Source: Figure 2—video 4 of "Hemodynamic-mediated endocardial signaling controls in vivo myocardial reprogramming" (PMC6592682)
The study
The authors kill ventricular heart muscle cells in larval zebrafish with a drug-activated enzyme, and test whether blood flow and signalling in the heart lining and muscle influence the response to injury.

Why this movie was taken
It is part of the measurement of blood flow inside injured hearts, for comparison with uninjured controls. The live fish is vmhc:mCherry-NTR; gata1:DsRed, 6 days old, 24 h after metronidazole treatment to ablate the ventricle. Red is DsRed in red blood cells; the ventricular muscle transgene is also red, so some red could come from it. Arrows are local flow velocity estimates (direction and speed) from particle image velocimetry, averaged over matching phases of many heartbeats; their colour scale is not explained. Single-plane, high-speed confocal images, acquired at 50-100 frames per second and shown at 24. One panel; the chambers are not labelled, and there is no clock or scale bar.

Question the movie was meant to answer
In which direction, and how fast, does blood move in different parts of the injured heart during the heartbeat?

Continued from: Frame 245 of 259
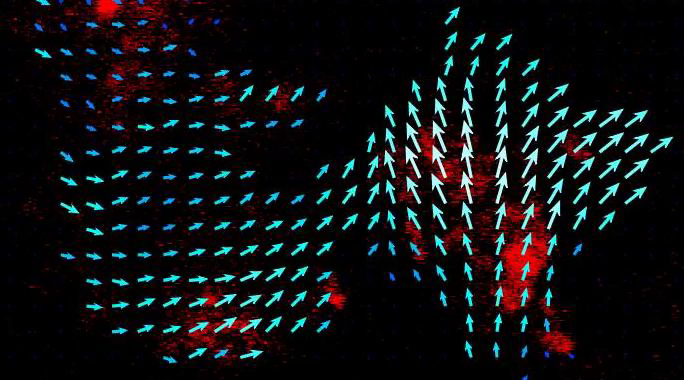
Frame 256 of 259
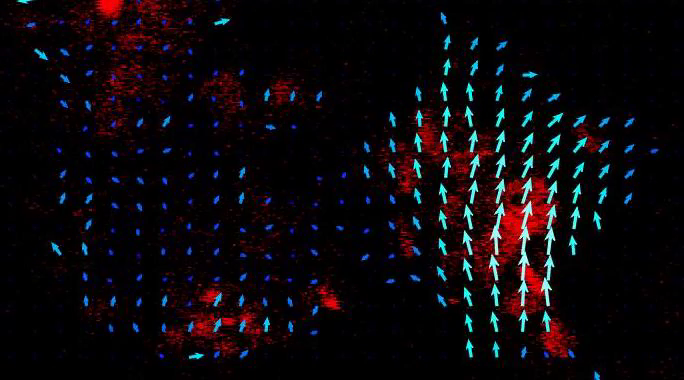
The ventricle has probably finished contracting again, while the atrium still fills from the veins. Ventricular flow toward the canal fell sharply across the chamber and is now close to zero, fading last along its lower canal side. The stream through the waist died with it, as expected if ventricular contraction drove it. Labelled patches on the ventricular margins stay almost in place, so any surviving muscle there is not visibly shortening now.

Atrial inflow outlasts this stop. The large cluster of labelled cells rises, and an elongated group follows it in from the tapering lower end, where flow sped up. Flow in the upper and canal-side atrium slowed instead, so the fastest blood now lies nearer the veins. Losing the canal stream could explain this, but so could slowing wall expansion.

The field closely resembles frame 105, two beats earlier, so this pause with continued venous filling is a regular part of the cycle. No labelled cells are seen crossing the canal here; regurgitation remains the likelier reading of the earlier streams, but its link to injury is unproven.

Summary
The atrium fills from the veins, then contracts and pushes blood through the canal into the ventricle, whose muscle was partly ablated. The beat repeats every 75 frames, but each image is held for five, so one beat spans 15 images: 0.15–0.30 s at 50–100 frames per second if every acquired image is shown. Early ventricular filling (frames 55–65, 130–140, 205–215) probably begins with relaxation, and atrial contraction then strengthens it (65–70, 140–145, 215–220). Ventricular blood next reverses toward the canal, low in the chamber first (5, 80, 155, 230), then throughout (10, 85, 165, 240), with a stream running into the atrium. It nearly stops by 25–30, 105, 175 and 256, while labelled cells keep entering the atrium from the veins. The atrium finally expands outward (55, 130, 205).

The chamber labels rest on venous inflow, contraction order and the matching layout of the control hearts. Labelled ventricular margin patches return to the same places each beat, and the lower-wall one swings by about a fifth of the chamber's width. They are probably surviving muscle, so the ventricle still contracts, though how strongly is unknown. Frame 75 is a misplaced image, and the lower half of frame 90 is corrupted.

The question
Largely answered for direction, only partly for speed. Ventricular blood moves away from the canal during filling (frames 65–70, 140–145, 215–220) and toward it during contraction (5–15, 80–85, 155–165, 230–240). Atrial blood rises from the venous end (105, 175, 256), fans outward (130, 205), then reverses inward (140–145, 225). In the canal, arrows point into the atrium during ventricular contraction and are roughly twice as long as the forward ones. Summed over the movie, they favour the atrium by about 2.6 to 1, whereas control canal arrows favour the ventricle several-fold. The injured heart therefore probably regurgitates, although normal outflow near the canal, out-of-plane flow or wall motion could contribute. Speed is only relative, because the arrows have no scale: the ventricle is fast in filling and contraction and nearly still in its pause. Fields one beat apart are alike but not identical, so they are not one beat replayed, though averaging may link them. One injured and one control vector movie, in different planes, cannot prove that ablation caused the difference.

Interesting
1. Arrows run from ventricle into atrium as the ventricle contracts, and faint patches shift the same way (155–165, 230–240); the control canal shows no such stream. Injury may leave the valve leaking. In other zebrafish work, reversing flow induces endocardial klf2a [PMC2773122], and ablating valve cells raises retrograde flow and klf2a [PMC6831700]; a later paper reports that oscillating forward and backward flow had been found in injured hearts [PMC10817848]. Confidence is moderate. Test by tracking single red cells across labelled valve leaflets in several planes, in ablated and control hearts.

2. Ventricular reversal starts low and ends there last (155–175, 230–256), where the muscle patch also moves most; its gap to the canal-side patch shrinks by about a quarter. Surviving muscle may be patchy, or this may be normal conduction or twisting, and nearby arrows may partly track muscle. The order is fairly certain; its cause is not. Test with calcium imaging and a muscle reporter before and after ablation.

3. The atrium surges outward while in-plane venous inflow is low and the ventricle is almost still (130, 205). Blood may enter from outside this plane, or existing atrial blood may be moved by whole-heart motion. The pattern is fairly certain, the source unknown. Test with volumetric imaging of the atrial wall, its venous inlet and red cells.

